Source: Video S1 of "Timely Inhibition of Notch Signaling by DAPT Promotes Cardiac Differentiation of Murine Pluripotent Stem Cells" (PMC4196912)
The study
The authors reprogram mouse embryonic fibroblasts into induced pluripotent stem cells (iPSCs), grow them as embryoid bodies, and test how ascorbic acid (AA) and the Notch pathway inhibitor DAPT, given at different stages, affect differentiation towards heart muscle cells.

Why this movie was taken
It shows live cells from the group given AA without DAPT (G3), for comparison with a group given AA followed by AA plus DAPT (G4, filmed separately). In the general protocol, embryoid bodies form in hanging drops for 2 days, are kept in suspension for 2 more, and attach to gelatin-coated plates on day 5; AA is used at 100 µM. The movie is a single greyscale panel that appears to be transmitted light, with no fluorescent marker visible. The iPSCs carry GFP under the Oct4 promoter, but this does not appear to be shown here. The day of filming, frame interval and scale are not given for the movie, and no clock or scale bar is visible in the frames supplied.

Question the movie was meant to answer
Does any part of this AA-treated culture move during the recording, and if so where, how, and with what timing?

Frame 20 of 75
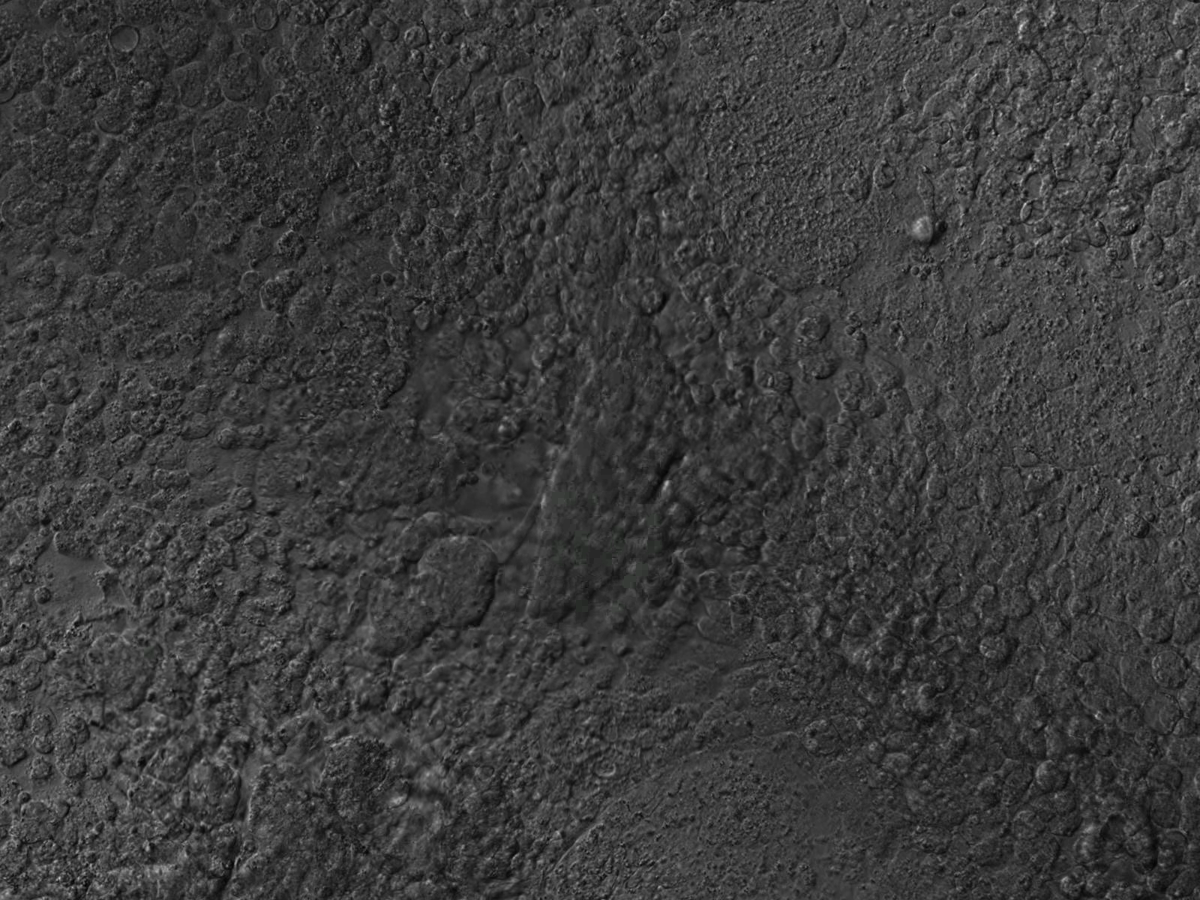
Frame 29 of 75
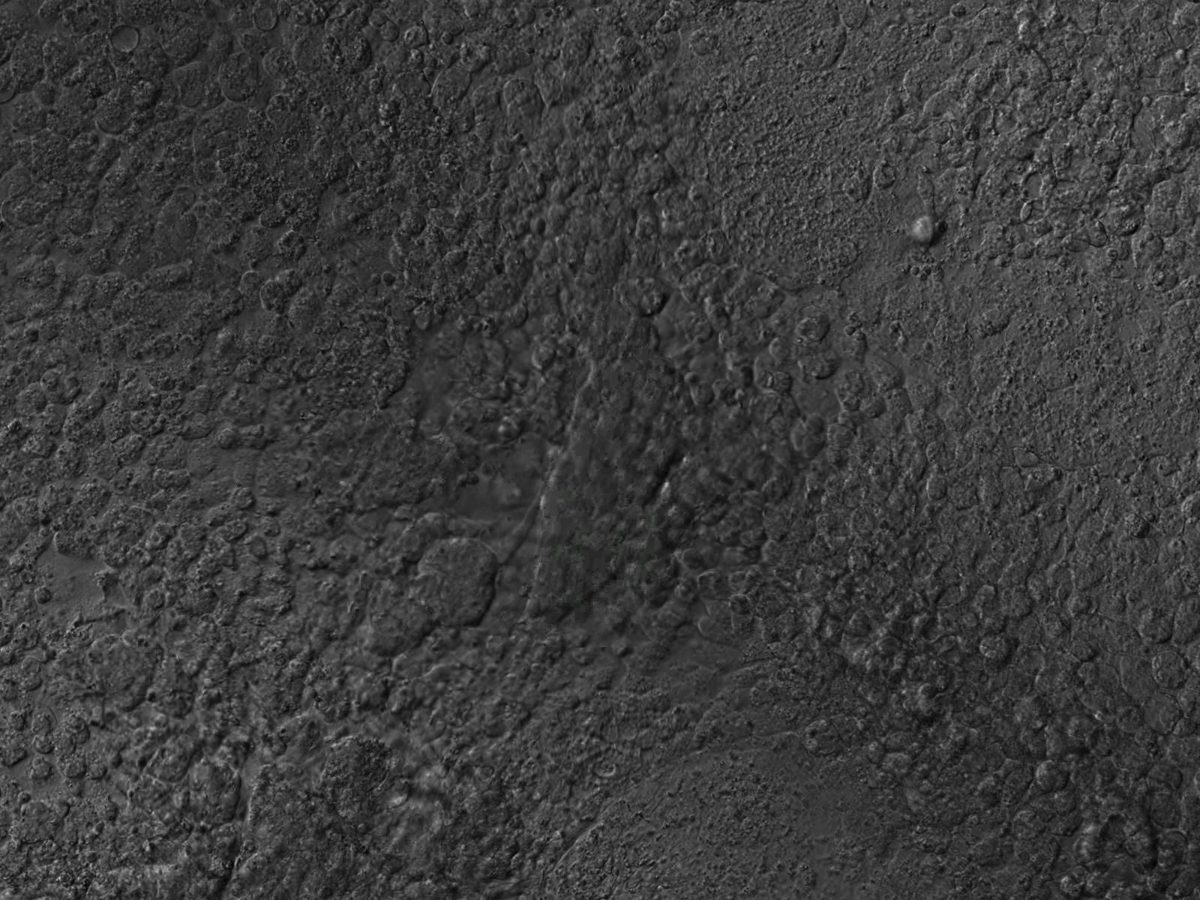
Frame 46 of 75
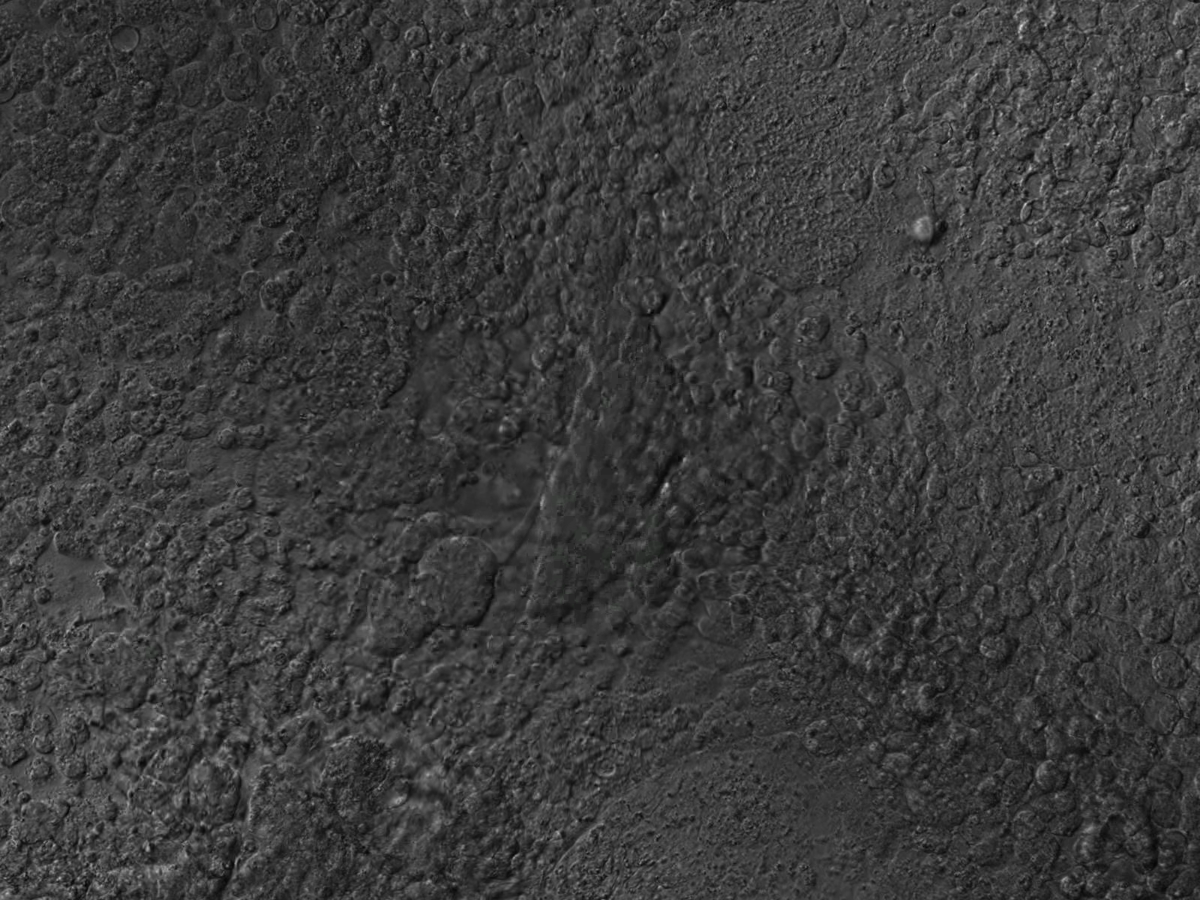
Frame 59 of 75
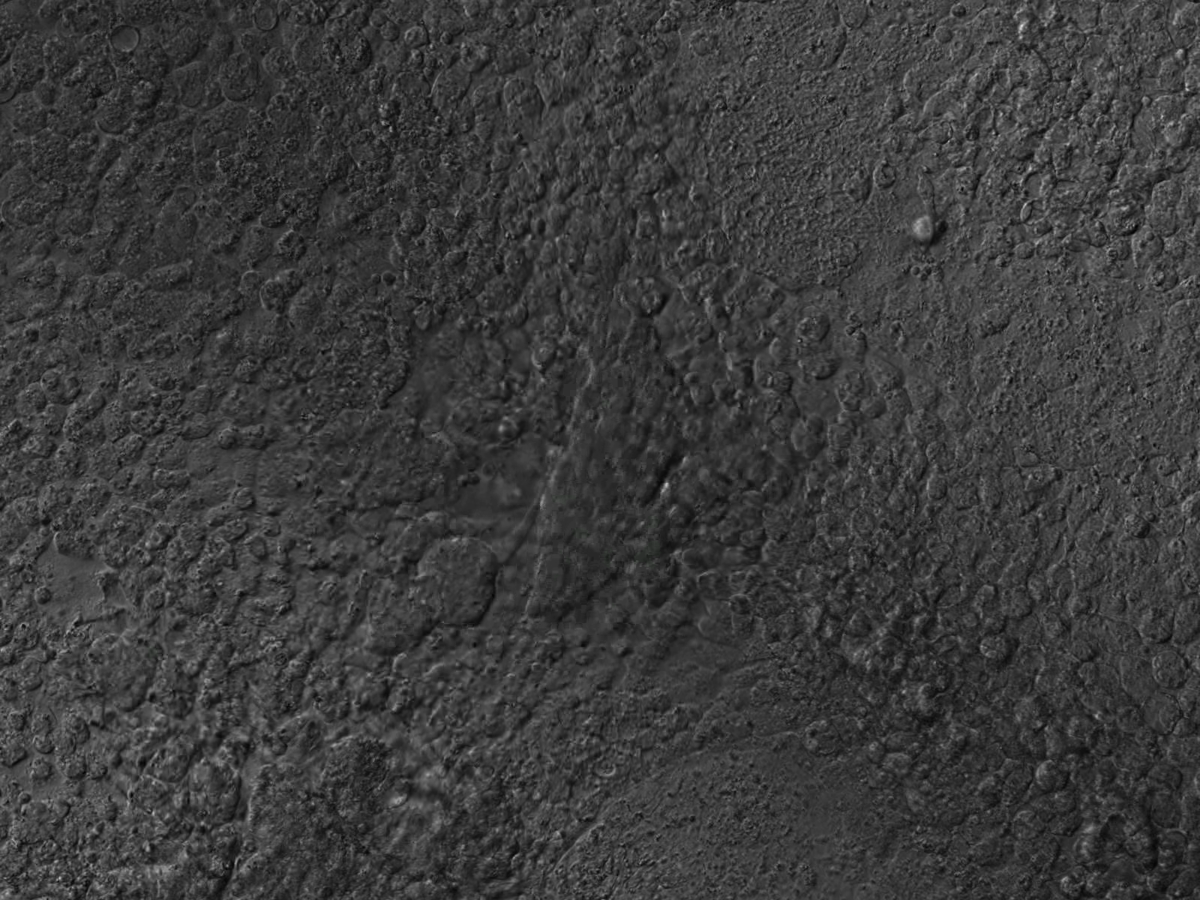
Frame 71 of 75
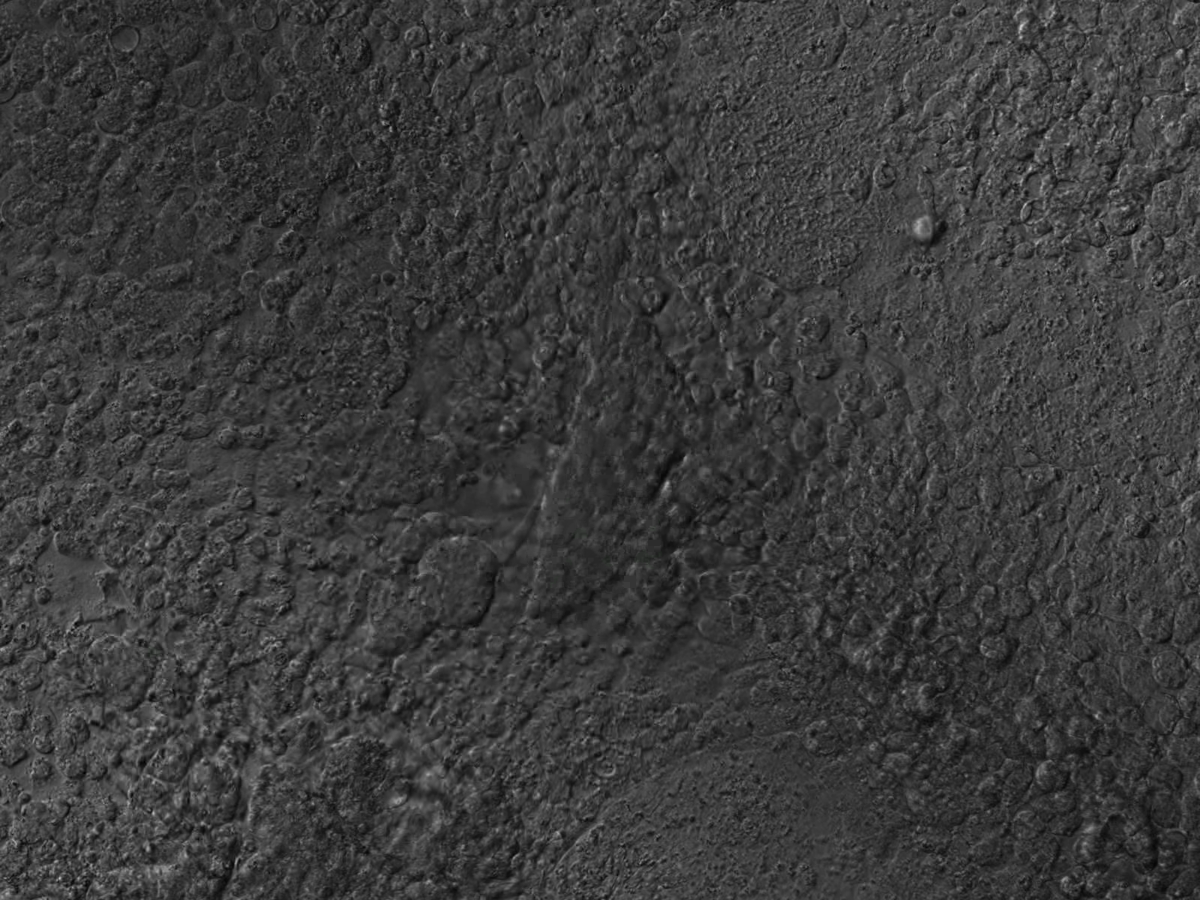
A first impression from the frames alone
The mound may fire with every second cluster beat (2:1 coupling), not on a separate pacemaker. Noted cluster beats fall near frames 7, 11-12, 17, 22-23, 28-29, 33, 38, 44, 49, 53-54, 59, 65-66, 69-70 and 75. Noted mound beats fall near 8-9, 19-20, 29, 39, 48-49, 58-59 and 71. All seven mound beats lie within about 2.5 frames of alternate cluster beats (first, third, fifth and so on), and no mound beat accompanies an intervening one. This revises the notes' reading of three separately paced patches. In cardiac tissue, 2:1 conduction block occurs when a poorly coupled or slowly recovering region can follow only alternate impulses. Against this, the mound-minus-cluster delay is not constant (about +2.5 to -0.5 frames), and two independent rhythms with a period ratio near 2 could stay aligned this long by chance. The link to block is inference.

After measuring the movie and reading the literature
Three heart-cell patches beat at different rates
In one movie, all seven beats of a slow heart-muscle patch fall near every second beat of a neighbouring patch, but the timing between them wanders so widely that two independent rhythms can explain it, and seven beats are too few to decide.

The tests that would settle this, pacing, calcium imaging and a longer recording, cannot be run on 75 frames of transmitted light. What follows concerns timing in one pair of patches in one movie.

Seen: three areas of this AA-treated outgrowth contract on different schedules. A rounded cluster beats about every 5.3 frames, a lower-left mound every 10.4, and a central wedge every 4.4 with two long pauses. Frame duration is unknown. The first reader's observation holds: 7 of 7 mound beats lie nearest an odd-numbered cluster beat, within 2.3 frames, and the mound is still at the intervening ones.

The inference to 2:1 block is not supported, though not refuted. The delay wanders over more than half a cluster cycle (SD 1.17 frames), whereas parts of one patch keep time to 0.06-0.11 frame by the same method. In 2 of 7 beats the mound contracts first, with the cluster at rest, so short-latency conduction fails for those beats. Mound intervals do not follow the odd cluster pairs (r = -0.30, six intervals). Independent simulated clocks alternate strictly in 30% of movies, or 12% when the mound's period is left free, and the pattern was picked after inspection. Nearly motionless tissue separates the patches.

Some results go the other way. Independent clocks usually break parity sooner, at a median of the fourth mound beat. If the mound is driven by the preceding cluster beat with a latency of 4.6-7.9 frames, parity survives, all seven delays are positive, and intervals correlate (r = +0.62, P = 0.11). In-sample likelihoods tie, and leave-one-out prediction favours 2:1, partly through one long interval. My restoring-force test lacks power (all). These lower my confidence in independence to about 70%, leaving about 15% for loose entrainment and 10% for block, nearly all of it long-latency. These are judgements; separate pacemakers remain an inference.

Video S2 has one coherent region, so it neither repeats nor contradicts the pattern. With one movie per group, nothing follows about AA or DAPT.

The paper uses the movie only to show beating. Figs 2-7 and S1 contain no beat timing, although Fig. 2A outlines more than one beating area at day 16. The nearest paper opened, PMC6895104, already reports independently beating regions by motion analysis. All that remains new is a near-2 period ratio over seven beats, which chance can produce. A recording several times longer would decide, because independent patches would slip onto the other cluster beats.

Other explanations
(1) Loose mutual modulation or entrainment of two pacemakers near 2:1: about 15%. For: parity 7 of 7. Against: no restoring tendency shown, though the test is weak.
(2) 2:1 block from R to M with long, variable latency (4.6-7.9 frames, about one R cycle): about 8%. For: parity, all 7 delays positive, r = +0.62 (P = 0.11), leave-one-out likelihood. Against: latency SD 1.25 frames, over ten times the within-patch jitter; latency close to a whole cluster cycle across a short gap is physiologically strained (inference).
(3) 2:1 block with short latency, as the first reader framed it: about 2%. Against: M leads in 2 of 7; delays span 57% of an R cycle; r = -0.30. Simulated 2:1 with 0.3-0.6 frame jitter gives phase concentration 0.95-0.99 against 0.80 observed.
(4) M driven by the central wedge: under 2%. Parity fails (nearest C beats 1, 3, 4, 7, 9, 11, 14; concentration 0.46).
(5) Artefact (codec, drift, passive drag): under 1% for the beats themselves; M moves by 0.5-0.9 px against 0.01-0.06 px noise.

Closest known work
Nearest: PMC6895104 (opened in passages). Label-free motion analysis of spontaneously beating cardiomyocyte tissue finds several contraction origins and small independently beating regions. Same: separate beating regions seen by displacement. Left over here: a near-2 period ratio between two patches of a mouse iPSC outgrowth, not shown to be more than coincidence.
PMC3123623 (opened in passages): two cardiomyocytes beat independently until joined by a fibroblast, then synchronise with delay and sometimes lose synchrony. Same: independent or loosely coupled rhythms. Differs: single-cell chips.
PMC7523067 (opened in passages): hESC-cardiomyocyte grafts uncoupled from the host and, in one heart, from each other, with fluctuating periodicity. Differs: injured hearts, optical mapping.
PMC12900431 (opened in passages): phase resetting of hiPSC-CM spheroids and modulated parasystole with 2:1 locking; the mechanism rival 1 would need. Differs: driven spheroids and patient ECGs.
PMC8633008 (passages): mouse EB video contractility; independence of areas not addressed in the passages seen.
PMC3043062 (passages): synchrony within a colony only.
Search hits only, not opened: PMC8920264, PMC5644204.

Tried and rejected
- Mound locked to the wedge: parity fails.
- Cluster locked to the wedge: nearest-beat delay SD 1.91 frames, no lock.
- Small mound twitch at intervening cluster beats: none above 2.7% of peak or about 0.02 px, limited by codec skipping.
- Restoring-force test: uninformative, not evidence of independence.
- Shuffling M's own intervals against the real R train reaches the observed concentration in 92% of runs, but keeps the matched mean period, so is weak evidence.
- Apparent delay SD of 1.49 within R: edge artefact of the unmatched frame-75 beat; the 13 matched pairs give SD 0.08.
- Missing frames as cause of the wedge's pauses: rejected, R and M keep ordinary intervals there. The pauses, about 1.7 times the usual interval, are unexplained.
- My first draft treated the mound's two early beats as decisive and gave independence 85% and 2:1 block 4%; a check did not support that confidence.

